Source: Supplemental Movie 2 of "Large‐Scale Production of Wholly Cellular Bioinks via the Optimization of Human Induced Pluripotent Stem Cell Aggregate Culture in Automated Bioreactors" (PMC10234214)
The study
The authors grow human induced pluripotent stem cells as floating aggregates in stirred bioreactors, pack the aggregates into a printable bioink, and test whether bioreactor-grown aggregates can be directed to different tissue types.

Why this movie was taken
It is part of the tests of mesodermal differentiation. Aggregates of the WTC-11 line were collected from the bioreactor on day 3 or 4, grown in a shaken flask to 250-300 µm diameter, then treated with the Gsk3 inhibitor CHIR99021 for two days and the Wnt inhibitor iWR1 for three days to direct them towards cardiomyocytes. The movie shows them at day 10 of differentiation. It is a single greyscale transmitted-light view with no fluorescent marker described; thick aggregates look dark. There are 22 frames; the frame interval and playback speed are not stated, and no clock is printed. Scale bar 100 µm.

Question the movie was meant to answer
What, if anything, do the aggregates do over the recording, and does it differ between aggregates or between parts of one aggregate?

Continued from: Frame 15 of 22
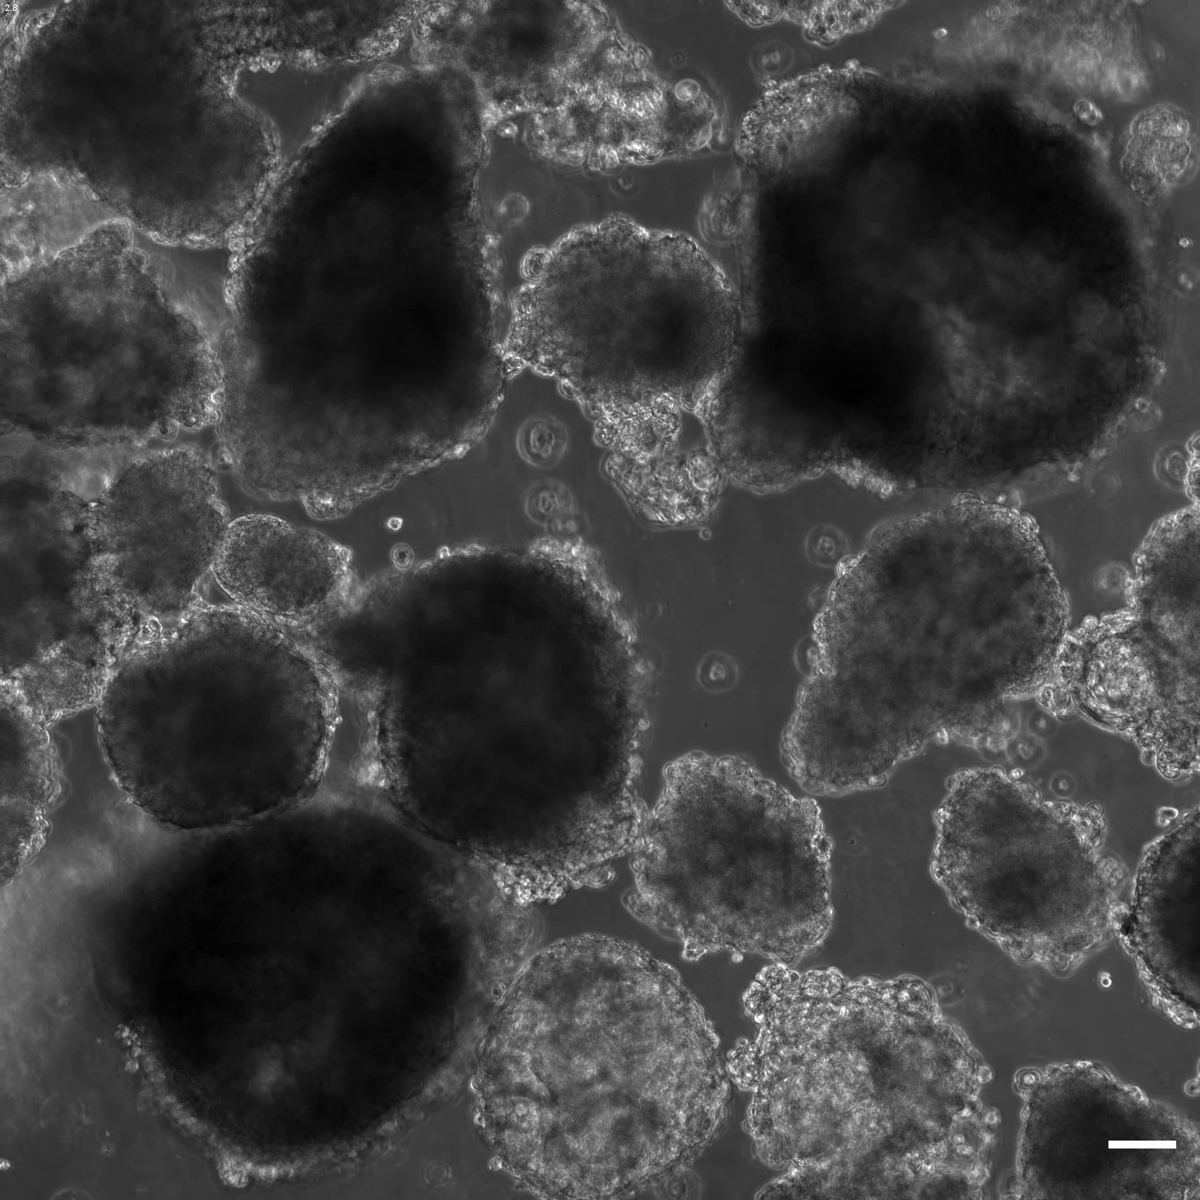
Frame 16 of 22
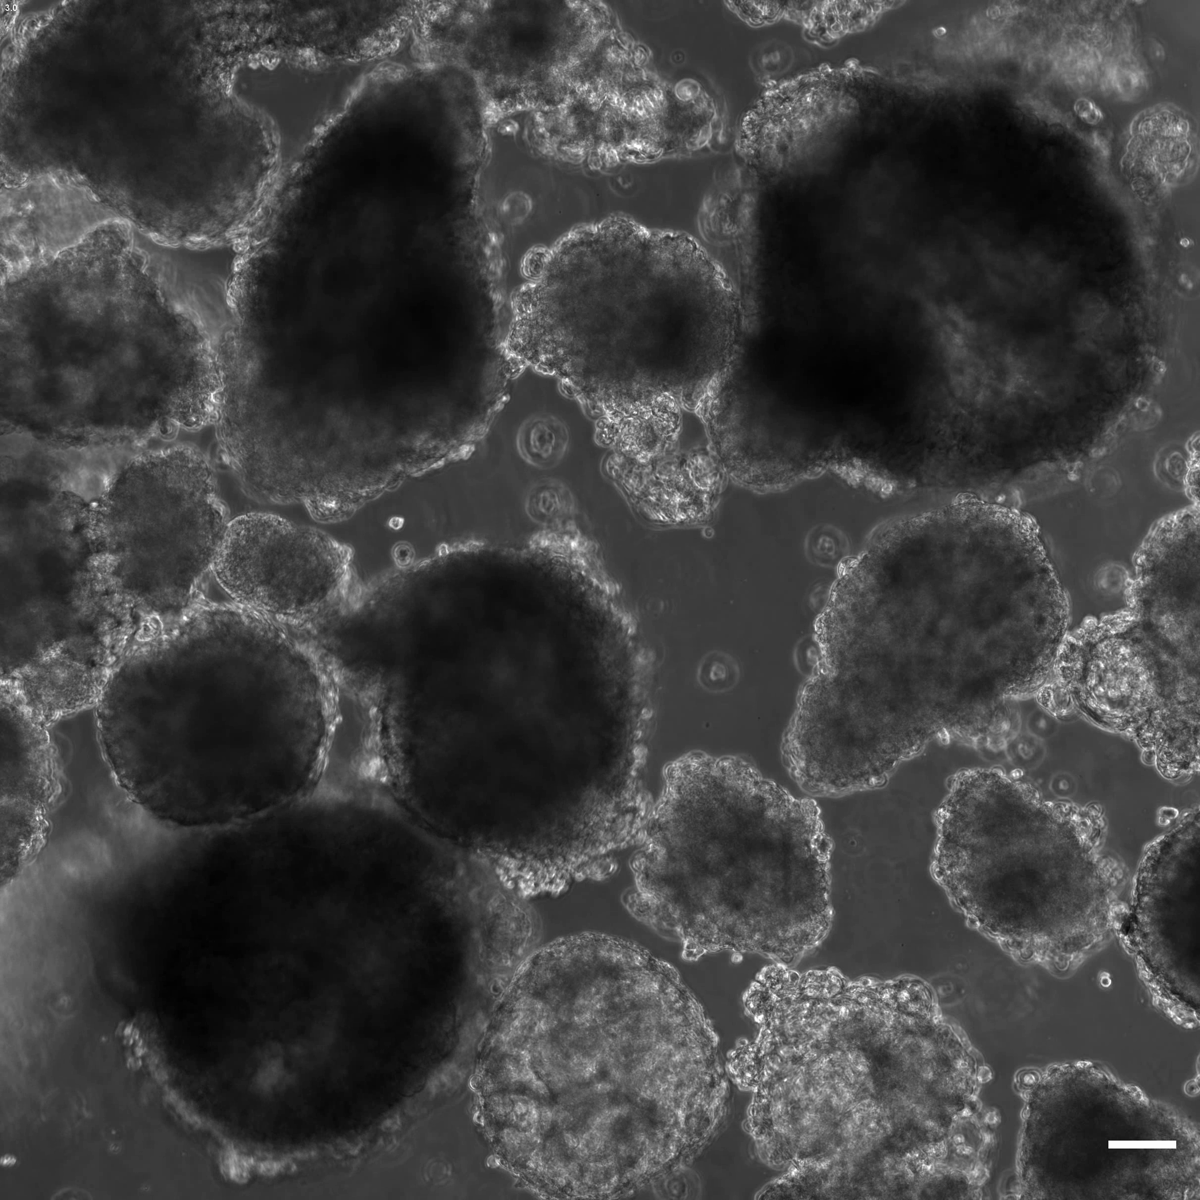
The lower-left aggregate contracts for a third time and carries its neighbours with it. Its bottom edge rises by about 8 µm and smears, as it would if tissue were still moving during the exposure. The central aggregate's right margin, which had dipped during its own beat, is swept upward by about 12 µm, and its upper border rises by several micrometres. The central aggregate moves more as a body than it changes outline, so this movement is probably push transmitted from the aggregate below. The round aggregate shifts only slightly.

The lower-left aggregate's contractions around frames 3, 10 and 16 are six to seven frames apart, roughly 1.2-1.4 s if the counter is in seconds, while the central-round pair moved on its own schedule at frames 3, 9 and 14. What looked like one irregular cluster is better explained as two pacemakers whose pulls add together.

The elongated aggregate makes its fourth beat, going from rest to a full displacement of 6-7 µm within this one interval, five frames after frame 11. The largest aggregate stays relaxed, and the translucent aggregates at the bottom show no clear beat.

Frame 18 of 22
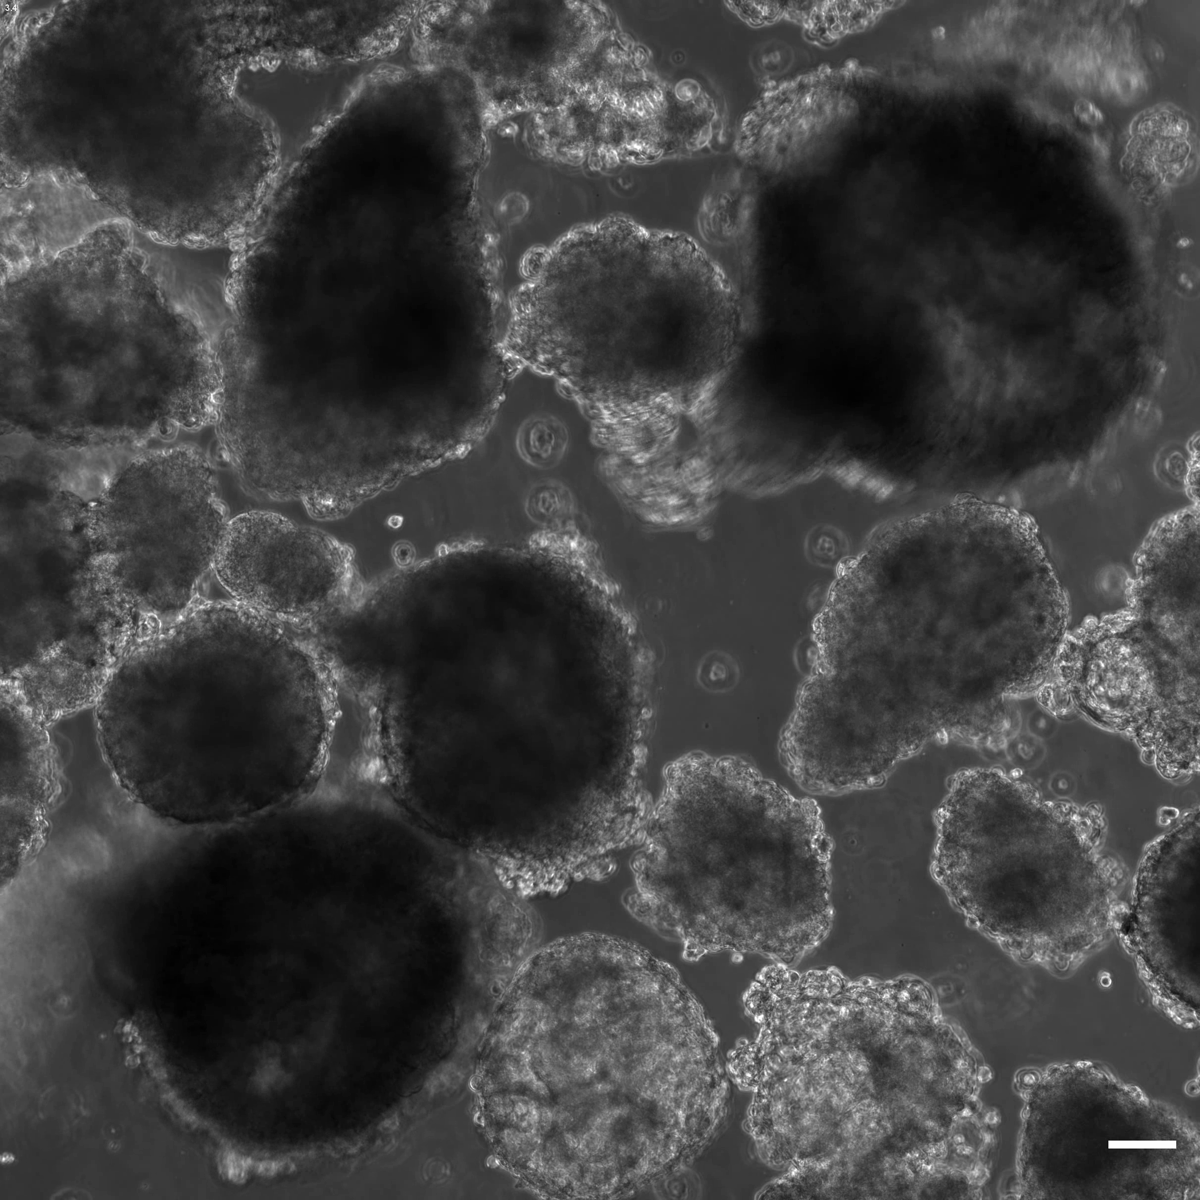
The largest aggregate fires a fourth beat, quiet through frame 17 and then caught mid-stroke in frame 18. Its left flank has travelled only about 6 µm of its usual 13-15 µm, so this beat starts slightly later than an exact five-frame rhythm would place it. The pale clump, the left flank and cells on the far margin all smear, while nearby loose cells and most neighbours stay sharp. The stroke therefore moves nearly the whole aggregate, as expected if excitation spreads through much of it within one exposure, though a contractile region could also be hauling the rest. The small middle aggregate stays mostly sharp, so it transmits little of this pull.

The elongated aggregate holds its fourth beat through frame 17 and has recoiled by frame 18, as the largest is only starting. The lag between them is now more than two frames, so they are drifting apart rather than phase-locked.

The lower-left aggregate reaches its peak of about 11 µm in frame 17 and begins to release in frame 18. The bean-shaped aggregate's lobe beats again in frame 18, by about 3 µm, as large as before, which strengthens the case for a fast local pacemaker there.

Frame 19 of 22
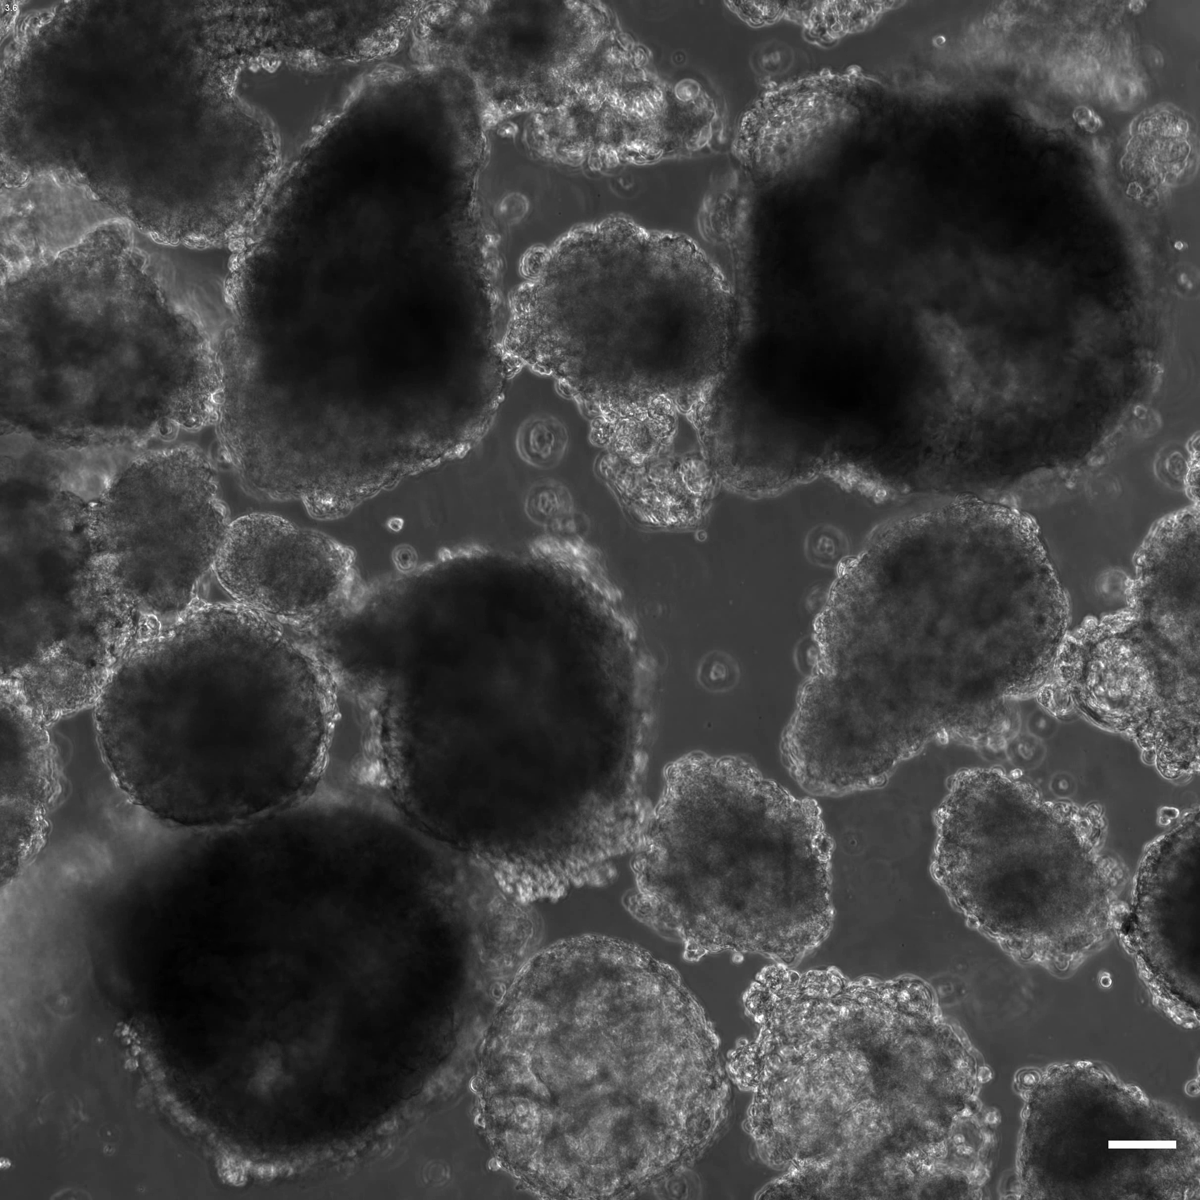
The lower-left aggregate is relaxing from its third contraction while the largest aggregate completes the stroke of its fourth beat, so nearby aggregates are again in opposite phases. The lower-left aggregate's bottom edge drops by about 5 µm. The central aggregate, no longer held up, sinks by roughly 8-10 µm and its margins smear, showing tissue still in motion. Its right margin passes slightly below its resting place, which may mark the start of another beat of the central-round pair. The translucent round aggregate nearby shifts back by about 2 µm, more likely released than beating.

The largest aggregate's left flank and upper-left shoulder move further outward, the flank reaching about 18 µm, and the pale clump, smeared in frame 18, is sharp without having swung back. The stroke begun in frame 18 is therefore complete, and by the pattern of earlier beats a return should come next. Full displacement comes six frames after frame 13, so this aggregate's period is probably a little over five frames. The elongated aggregate rests between beats, out of phase with the largest.

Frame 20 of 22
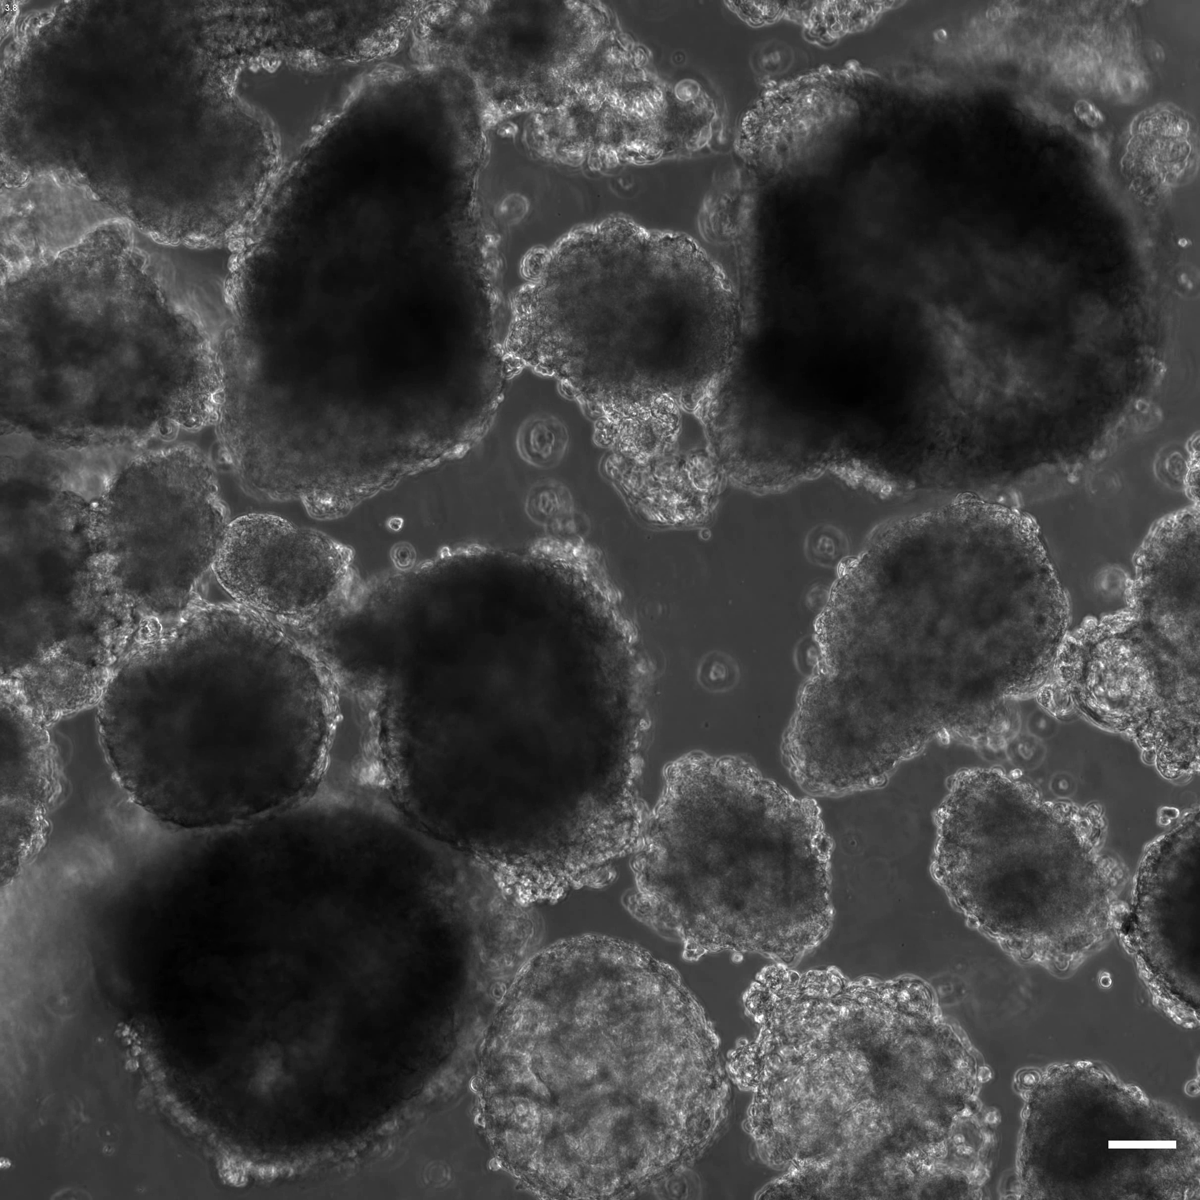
The largest aggregate is relaxing from its fourth beat. The left flank recoils by about 14 µm, the pale clump swings back by about 10 µm, the upper-left shoulder withdraws by about 5 µm, and the small middle aggregate follows by about 2 µm. Return within two frames of the stroke matches the earlier beats, so the tissue repeats its contraction shape as well as its rate. Calcium clearance and elastic recoil probably drive this return.

In the left-hand cluster, the central-round pair makes a fourth beat. The central aggregate's right margin dips to about 5 µm below rest, and the round aggregate is drawn a few micrometres toward it, as in frames 9 and 14. The lower-left aggregate, which has finished relaxing, stays still. The pair's intervals of five to six frames, about 1.1 s if the counter is in seconds, are shorter than the lower-left aggregate's six to seven. Two separate pacemakers in contact therefore explain the cluster better than one irregular pacemaker. The elongated aggregate and the bottom translucent aggregates stay essentially still.

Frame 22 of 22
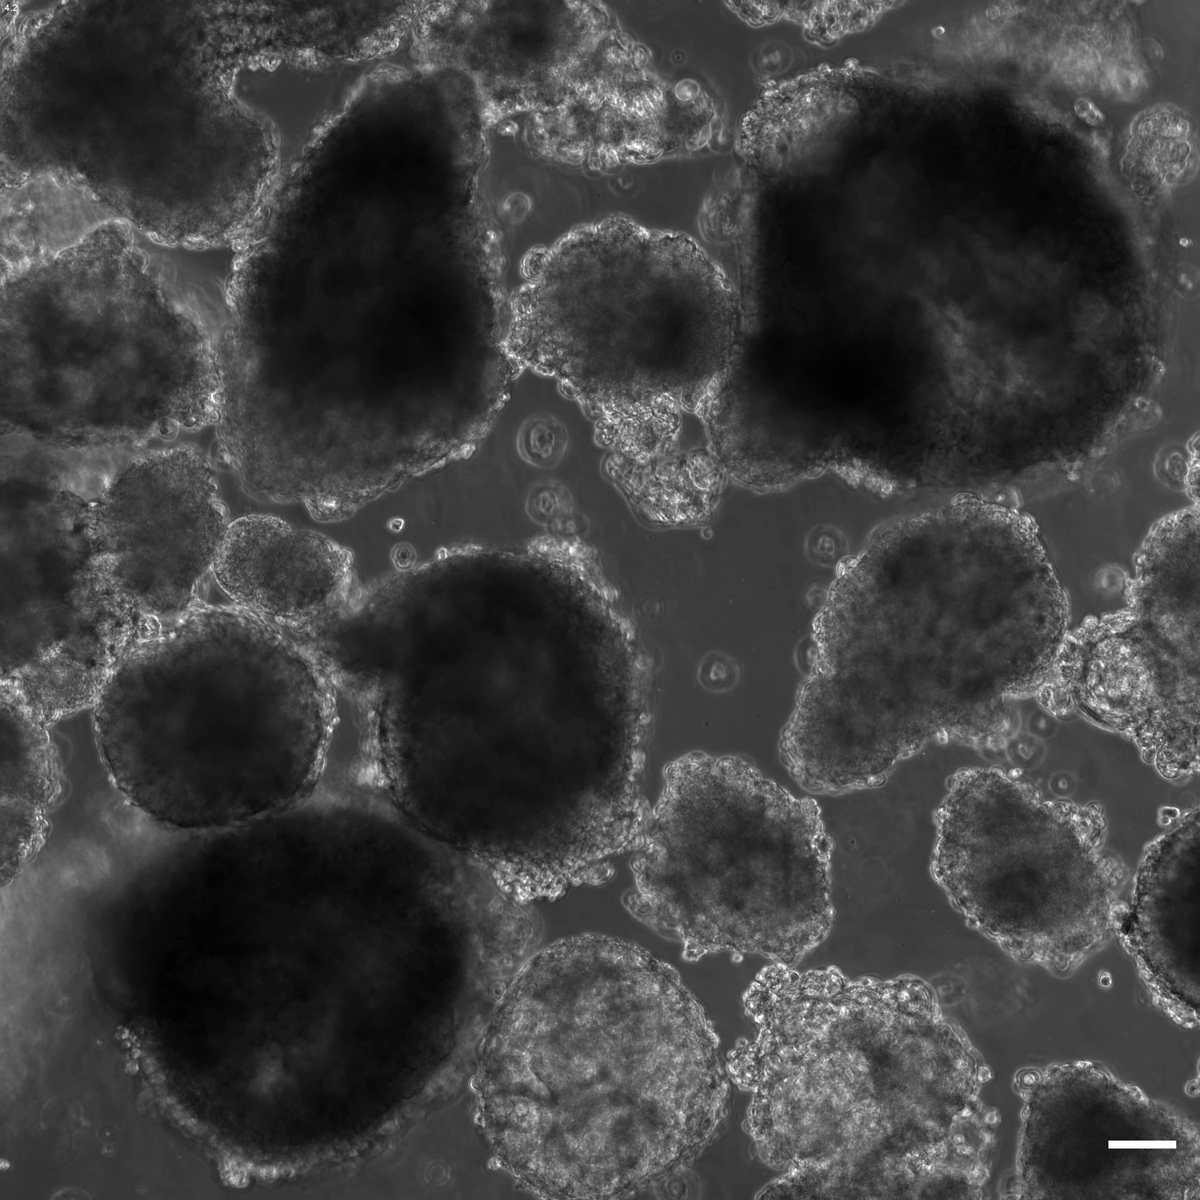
The elongated aggregate makes its fifth beat as the movie ends. Its lower edge and flank are already fully out in frame 21, by about 7 µm at the lower edge, and are held there in frame 22. Its beats at frames 2, 7, 11, 16 and 21 are all of similar size and average about 4.75 frames, or 0.95 s if the counter is in seconds. The largest aggregate, relaxed in both frames, averages slightly over five (about 1.03 s). Its lag behind the elongated aggregate grew from one frame to more than two, so the two probably run on separate pacemakers.

The bean-shaped aggregate's tapered lobe shifts a sixth time in frame 22, by about 3 µm, while its broad end moves about 1 µm. Beats at frames 3, 7, 10, 14, 18 and 22 make it the fastest in the field, at about 0.75 s, and support a local contractile patch. The central-round pair relaxes, and the dark aggregate at the far edge of the view stays at rest.

The cobbled and small pale aggregates never move on their own over about 4 s. Function thus differs between and within aggregates, probably through uneven cardiac conversion, although beats rarer than one in 4 s would be missed.

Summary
These stem-cell-derived aggregates behave as patchy, spontaneously active tissue in which each active aggregate keeps its own time. The likely machinery is cardiomyocytes: pacemaker-like depolarisation admits calcium, sarcomeres shorten, and calcium clearance with elastic recoil restores shape. No marker confirms this. The counter runs from 0.0 to 4.2, probably seconds, at 0.2 per frame.

The largest aggregate displaced its flank by about 13-18 µm at 0.4, 1.4, 2.4 and 3.4-3.6 s (period about 1.03 s), stayed displaced for about two frames each time and then recoiled. The elongated aggregate moved by about 6 µm at 0.2, 1.2, 2.0, 3.0 and 4.0 s (about 0.95 s). The left-hand cluster held two rhythms: the central-round pair at 0.4, 1.6, 2.6 and 3.6-3.8 s (about 1.1 s), and the lower-left dark aggregate at 0.4, 1.8 and 3.0 s (about 1.3 s), lifting its neighbours. The bean-shaped aggregate's tapered lobe shifted about 3 µm at 0.4, 1.2, 1.8, 2.6, 3.4 and 4.2 s (about 0.75 s). A dark aggregate cut off by the far edge of the view made brief 7 µm excursions at 0.0-0.2 and 2.2-2.4 s. The cobbled and small pale aggregates stayed within 1-2 µm. No lasting growth or fusion was visible, as expected over seconds.

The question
The movie answers clearly that several aggregates move rhythmically, each at its own rate, and that others do not. Frames 3, 8, 13 and 18-19 show the largest aggregate's strokes; frames 5, 10, 15 and 20 show its returns. Frames 2, 7, 11, 16 and 21 show the elongated aggregate's beats. Frames 9, 14 and 20 show the central-round pair moving while the lower-left aggregate rests, and frames 10 and 16 show the lower-left aggregate's contractions.

Differences within one aggregate are only partly answered: the bean's lobe repeatedly moves two to three times as far as its broad end. Active shortening cannot be separated from passive pull, cardiac identity is inferred, and beats rarer than one in 4 s would be missed.

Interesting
First, touching is not enough to synchronise. The elongated aggregate's lead over the largest grew from one frame to more than two although a small aggregate touches both, and the left-hand cluster carried two rhythms across its contacts. In other work, cardiac spheroids printed in contact and cultured for five days shared synchronised calcium activity (PMC7854667), so contacts here may be too recent, or may lack gap junctions or cardiomyocytes. Confidence is moderate for separate rhythms, low for the cause. Calcium imaging of the same contacts over several days, with connexin 43 staining, would test it.

Second, rates span nearly threefold, from about 0.75 s in the bean's lobe to about 2.2 s in the edge aggregate. Different pacemaker strength or cell composition could explain this; confidence is moderate for the spread, but low for the slowest rate, which rests on one interval. Minutes of recording with motion tracked separately in each aggregate would show whether the rates persist.

Third, the largest movements are in big dark aggregates, but the fastest is in the fairly translucent bean, so darkness does not decide who beats. Elsewhere, aggregates above 300 µm when CHIR99021 was added became cardiac less efficiently (PMC11251028), so large beaters here may have grown or fused later. Confidence is low. Size at drug addition could be tracked, beating scored, then aggregates stained for cardiac troponin T.

